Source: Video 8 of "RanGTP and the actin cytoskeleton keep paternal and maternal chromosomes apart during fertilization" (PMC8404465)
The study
The authors film living mouse eggs during in vitro fertilization, following the chromosomes of the egg and of the sperm while the egg goes through its second meiotic division, and test what RanGTP signalling and F-actin do in where these chromosomes are.

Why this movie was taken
It is part of the test of F-actin after egg–sperm fusion. Left panel: egg treated with DMSO (control). Right panel: egg treated with Latrunculin B (LatB), an F-actin inhibitor. Eggs (from B6D2F1 females) were injected with mRNA for mCherry-MBD-NLS, which binds DNA and marks both maternal and paternal chromosomes in the same single channel (shown in grey). A hole was made in the zona pellucida before insemination. Confocal imaging, 3 min per frame; the printed clock runs from 0 to 207 min, with 0 at anaphase onset. The two panels come from different microscopes, so brightness cannot be compared between them. No scale bar is visible.

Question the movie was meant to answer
Where do the paternal and maternal chromosomes go after egg–sperm fusion, and does their behaviour or the distance between them differ when F-actin is inhibited?

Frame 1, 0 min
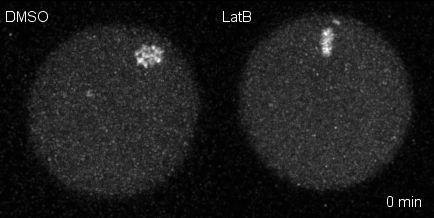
A mouse egg waits in metaphase II with its maternal chromosomes on a spindle beneath the cortex. Sperm fusion normally triggers calcium oscillations that end this arrest: sister chromatids separate, one set leaves in the second polar body, and the other stays to form the maternal pronucleus. Meanwhile the compact sperm chromatin must decondense in the same cytoplasm without being drawn into the meiotic spindle or expelled. F-actin supports the cortex, spindle rotation and polar body extrusion in mouse eggs. LatB, which sequesters actin monomers, tests whether it also controls where the two genomes go.

Both eggs still hold their maternal chromosomes as one undivided group, marked by mCherry-MBD-NLS, although the clock's zero is set at anaphase onset. The DMSO egg's chromosomes form a rosette, probably the plate viewed along the spindle axis. The LatB egg's form a bar pointing toward the surface, an edge-on plate, which implies a spindle lying parallel to the cortex.

The marker binds both genomes, so only position and shape suggest parentage. A faint patch lying well inside the DMSO egg's outline, at unknown depth, and a small body at the cortex by the outer end of the LatB plate are candidate sperm chromatin; the latter could instead be first polar body DNA. They lie roughly 40% and 12% of an egg diameter from the maternal plate, so the two eggs do not start alike.

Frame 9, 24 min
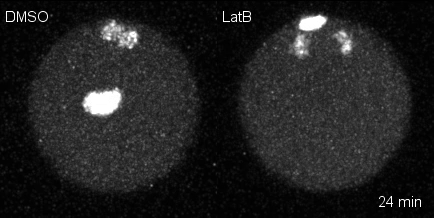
Both eggs are now separating maternal sister chromatids while remodelling the sperm nucleus. The two candidate bodies are very probably sperm chromatin: each enlarges and brightens steeply from the first minutes, overtaking the maternal chromosomes in area by about 15 min, which polar body DNA would not be expected to do. The first brightening may simply report marker reaching the sperm DNA after membrane fusion. The enlargement fits oocyte factors replacing protamines with histones and exposing methylated paternal DNA to MBD; saturation may exaggerate its size. In DMSO it levels off at about 21 min.

The maternal plates stay undivided through 15 min, and by 21 min both have split. The LatB sisters move apart along the cortex, as the edge-on plate predicted, so poleward separation does not require normal F-actin and is probably microtubule-driven. The DMSO sets still partly overlap in this view.

LatB-egg sperm chromatin lies at the cortex beside one maternal set, whereas in DMSO it remains well apart, near the middle of the egg's outline. Sperm enter through the surface, so it is probably at the cortex facing toward or away from the viewer rather than in the egg's centre. The difference between the eggs predates separation and may reflect fusion site.

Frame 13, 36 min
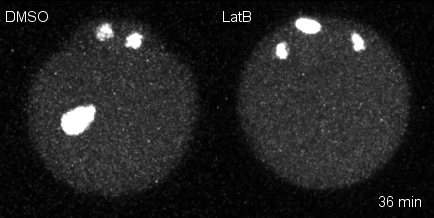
Both eggs are now drawing their maternal sister sets apart, but only the control is also reshaping its cortex. In DMSO the two sets resolve fully and tighten from granular rosettes into compact clusters. By 36 min the surface beside them flattens into shoulders, leaving both sets in a shallow bulge, probably the actomyosin-driven start of spindle rotation and polar body formation. The LatB egg stays round although its sets compact and nearly double their separation along the cortex, supporting microtubule-driven anaphase without cortical remodelling. The shorter DMSO separation may reflect a spindle tilted in depth.

The DMSO sperm chromatin moves steadily away from the maternal sets, from about 40% to over 50% of an egg diameter, turning as it goes. Actin-driven cytoplasmic flow could carry it, since in other activated mouse eggs furrow contraction sends cytoplasm away from the polarized cortex (PMC8448345), but flow is not visible here. LatB sperm chromatin stays at the cortex, between the departing sets, and its gap to the nearer one widens by about half as that set leaves, so neither set has yet carried it along. Different starting sites still confound the comparison.

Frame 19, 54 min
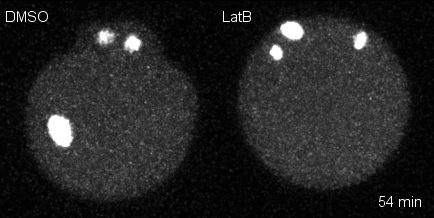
The control egg is building its second polar body while its two genomes move further apart; in LatB they draw closer together. In DMSO the shoulders deepen into concave flanks, so the shallow bulge becomes a distinct protrusion, probably through cortical actomyosin. Both maternal sets still lie inside it at nearly constant projected spacing, with no furrow visible between them, so it is not yet clear which will be retained. The sperm chromatin recedes to just over 60% of an egg diameter from them and turns through more than a right angle as it travels toward one side of the egg, as drag from cytoplasmic flow could cause. It also begins to shrink slightly.

The LatB egg stays round, and its sisters separate only slightly further as anaphase slows. Its sperm chromatin rounds up and slides about 12° along the cortex toward one maternal set, closing about a quarter of their projected gap. That set hardly moves, so the sperm chromatin does most of the approaching. Spindle microtubules may pull it, or it may drift where actin no longer anchors it; the frames cannot distinguish these.

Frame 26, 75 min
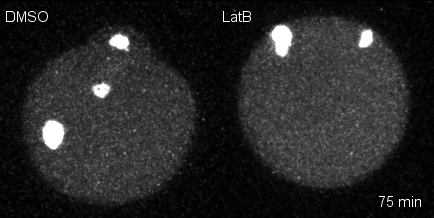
The control egg has now decided which maternal set to keep, because its division axis swings upright, whereas the LatB axis stays parallel to the cortex. From 54 to about 66 min the DMSO sets pivot at nearly constant projected spacing. From 69 min they separate quickly, roughly doubling the gap: one stays in the narrowing protrusion as the presumptive second polar body set, and the other travels inward. In other activated mouse eggs, furrow ingression and attraction of the chromosomes to the polarized cortex rotate the spindle (PMC8448345); spindle elongation, possibly helped by cytoplasmic flow, could then drive the fast separation. No completed furrow is visible.

DMSO sperm chromatin nearly halts about two thirds of a radius from the egg centre in projection, and the genomes' earlier divergence reverses as the retained set approaches. Its outline keeps shrinking, which fits recondensation of the remodelled paternal chromatin.

Without normal F-actin, LatB sisters keep their spacing along a round cortex and neither is internalized. The sperm chromatin and neighbouring maternal set close their gap, touching in projection by 66 min and then sharing one outline. Residual spindle microtubules may gather them, but saturation and unresolved depth leave true mixing unproven.

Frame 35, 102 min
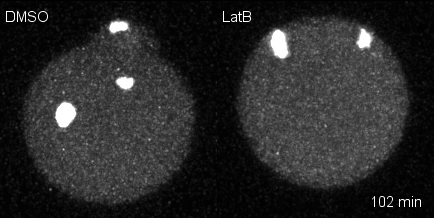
The control egg has completed its turn and holds an upright telophase arrangement, while the LatB egg still cannot reshape its surface. In DMSO the outer set flattens across the tip of the protrusion as the sisters reach their widest spacing at about 84-87 min; it then begins to shorten again. The retained set loses its hollow rosette and drifts sideways and slightly back outward, so anaphase elongation has probably ended. No closed furrow is visible.

DMSO sperm chromatin recedes slightly further until about 80 min, then reverses and moves toward the protrusion side. The flow that may have carried it has perhaps weakened or changed course. Because the retained set shifts away from it, the genome gap widens briefly and then returns close to its 75-min value. Meanwhile the sperm chromatin compacts steadily: its projected area is now little more than half its 30-min maximum. Recondensation is a recognized stage of paternal chromatin remodelling, between decondensation and pronucleus formation (PMC12751476), though turning in depth could add to the change.

LatB sisters barely move. The joined sperm-maternal body narrows and loses its waist by 102 min. Sperm chromatin recondensing as in the control, closer packing, or one lobe turning behind the other could each explain this, so mixing remains unproven.

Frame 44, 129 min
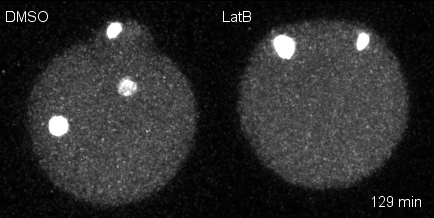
The control egg is leaving meiosis and beginning to turn its retained maternal chromosomes into a pronucleus. Until 120 min that set stays compact and angular; by 126 min it is rounder, dimmer and granular, as expected if a nuclear envelope is enclosing chromatin that is starting to decondense. The sperm chromatin changes from oval to a smaller, smooth sphere over the same minutes, so both genomes probably respond to a shared fall in Cdk1 and MAPK activity. Its internal texture is saturated and no envelope is labelled. The outer maternal set stays dense while tilting and compacting in the polar body protrusion.

After 114 min the control sperm chromatin heads back toward the side cortex, widening the genome gap by roughly 15%; its earlier reversal was brief.

The LatB egg stays round, with all chromatin cortical and dense. Its joined body broadens again, which favours turning lobes over lasting condensation as the cause of its earlier narrowing. No pronuclear transition is visible there yet.

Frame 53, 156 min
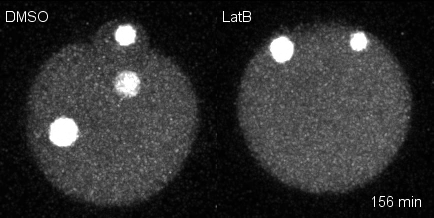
Both eggs are now moving from meiosis into interphase, with the control further along. In DMSO, the sperm chromatin and the retained maternal set swell steadily into spherical pronuclei, each growing by roughly 40% in diameter. The maternal nucleus is dimmest until about 138 min, then brightens as it expands. Since the marker carries an NLS, this probably reports a sealed envelope importing proteins, alongside decondensation. The larger sperm-derived nucleus fits the known size difference between mouse pronuclei; saturation may exaggerate it. Their centres stay about equally far apart, so directed approach has not begun. The outer maternal set also rounds and enlarges within a more sharply necked polar body.

In LatB, the lone maternal set changes from elongated to round by 144 min and widens by about 20%, and the joined sperm-maternal body then rounds and enlarges modestly. This suggests nuclear formation without normal F-actin, later in this egg, with both bodies still cortical. One smooth outline could mean a shared nucleus or two overlapping ones.

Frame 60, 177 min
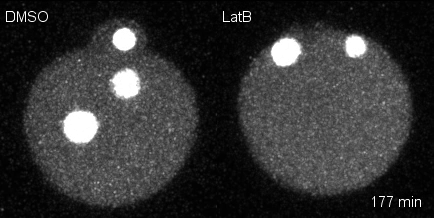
The control egg has begun bringing its two genomes together as separate pronuclei, with the paternal one doing the moving. Between 156 and 162 min the sperm pronucleus travels quickly inward from its peripheral site, by about 8% of an egg diameter, then nearly stops. The maternal pronucleus barely shifts, so their centres end about 20% closer. In other mouse zygotes, the male pronucleus forms in a fertilization cone and is moved rapidly inward as the cone flattens, helped by locally nucleated actin, before slower dynein- and microtubule-dependent centring (PMC7864974). This step resembles that first phase, but no cone is visible here and motion in depth could contribute.

Both control pronuclei keep growing, and the maternal one's bright network fills in until it nearly saturates, consistent with continued marker import and decondensation. The polar body nucleus also enlarges.

LatB bodies each swell by somewhat under 20% but remain near the cortex, so nuclear growth continues without normal F-actin. Their small, gradual inward shift and 10% closer centres may partly reflect expansion away from the surface. No comparable rapid step occurs, and the joined body still shows one outline.

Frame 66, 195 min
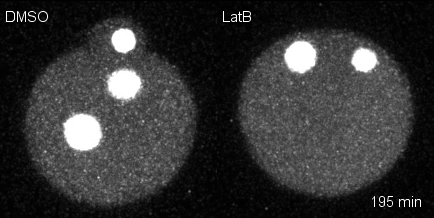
The control pronuclei are now mostly growing in place rather than approaching, while the LatB nuclei leave the cortex slowly. In DMSO both pronuclei widen by about 10%, and the maternal one saturates, as continued import and decondensation would produce. The paternal pronucleus drifts only slightly deeper after 183 min, and the centre-to-centre distance stays constant. The earlier rapid inward step therefore has not continued as pronuclear apposition. The polar body nucleus grows only slightly.

In LatB both nuclei shift gradually in the same direction around the egg, by roughly 10°, which suggests that the whole egg is rolling. They also move inward by several times their growth in radius, the joined body most, so expansion away from the surface cannot account for it. Microtubules may be moving them without normal F-actin, but rolling in depth could mimic this inward shift and the further 8% narrowing between them. The smaller maternal nucleus and the joined body each widen by 10-13%, and the joined body's single round outline still leaves a shared nucleus unproven.

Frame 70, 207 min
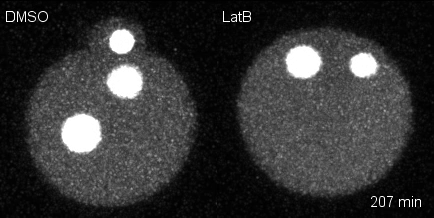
The control pronuclei have stopped converging, while the LatB nuclei keep moving inward. In DMSO the centre-to-centre distance holds until 201 min, then widens by roughly 7%, mostly in one step, with the maternal pronucleus shifting toward the polar body and the paternal one slightly away. Weak cytoplasmic flow or motion in depth could cause this. Both pronuclei enlarge only slightly and stay separate.

The joined LatB body moves about 10% closer to the egg centre and the lone maternal nucleus about 5%, while their shared turn fades to 2-3°. In-plane rolling does not account for the inward movement, though tumbling in depth still could. Microtubules may move them without normal F-actin. Their 5% narrower spacing is roughly what converging inward paths would give.

By the end, the control has expelled one maternal set and kept the genomes apart; the LatB egg retains both maternal sets, one apparently joined to the sperm chromatin. This fits F-actin supporting polar body formation and genome separation, but different starting sites, unresolved depth and one egg per condition limit the inference.

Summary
After fertilization, a mouse egg must halve its maternal chromosomes while keeping the sperm chromatin out of the meiotic spindle. In both eggs, the presumed sperm chromatin enlarged and brightened within 24 min, probably through marker access and protamine replacement, and maternal sisters had split by 21 min.

The control cortex bulged from about 36 min. Its sister sets turned upright (54–66 min), then separated quickly: one went to the polar body, the other inward, reaching widest spacing at about 84–87 min. Sperm chromatin meanwhile moved away toward one side of the egg and compacted, its projected area roughly halving between about 30 and 129 min. Nuclei formed from about 126 min and swelled, consistent with NLS-dependent import. The sperm pronucleus stepped inward at 156–162 min, but the pronuclei remained apart at 207 min.

The LatB egg stayed round. Its sisters separated along the cortex, probably by microtubules, and neither was expelled. The sperm chromatin slid along the cortex to one set, touched it by 66 min and then shared its outline. Rounded nuclei appeared from about 144 min and later moved slowly inward.

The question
Partly answered. In DMSO, the sperm chromatin recedes from the maternal sets by 54 min, from roughly 40% to over 60% of an egg diameter. One maternal set is expelled and the other is retained, and two separate pronuclei persist (102, 177, 207 min). In LatB, both maternal sets remain in the egg, and the sperm chromatin closes its small gap with one of them (54, 102 min), leaving one apparently joined body and one lone maternal nucleus (207 min). Behaviour and distance therefore differ, supporting a role for F-actin in polar body extrusion and in keeping the genomes apart. However, the LatB sperm chromatin started much closer (about 12% of an egg diameter), parentage is inferred, depth is unresolved, and each condition has one egg. In another LatB egg of the same study, with an injected sperm head, the cortex also stayed round and both maternal sets were kept, but the sperm chromatin remained distinguishable beside them, so joining is not shown to be a regular outcome.

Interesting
1. The LatB sperm chromatin and one maternal set share a single round outline from about 156 min. One envelope may enclose both genomes, or two nuclei may overlap. The joined body ends no larger than the control sperm pronucleus, so its size does not argue for a shared nucleus. Confidence in one is moderate to low. Unsaturated z-stacks with a lamin marker and parent-specific chromatin labels would decide.

2. The polar body set forms a nucleus almost in step with the pronuclei but stays smaller; the lone LatB maternal nucleus also ends smaller than the control maternal pronucleus. Limited cytoplasm could restrict the first, and delayed nuclear formation or competition for import factors the second. The size differences are fairly clear, although different microscopes make the second less certain; their causes are speculative. Import kinetics aligned to nuclear envelope formation, with altered cytoplasmic volume, would test this.

3. The LatB nuclei move inward late and gradually, without the control paternal pronucleus's rapid step. In other mouse zygotes the rapid step depends on the flattening fertilization cone and local actin, and a microtubule network moves pronuclei slowly (PMC7864974), so microtubules may act alone here. Confidence is low, because tumbling could mimic it. Three-dimensional tracking with fiducial particles, adding nocodazole after nuclei form, would test it.

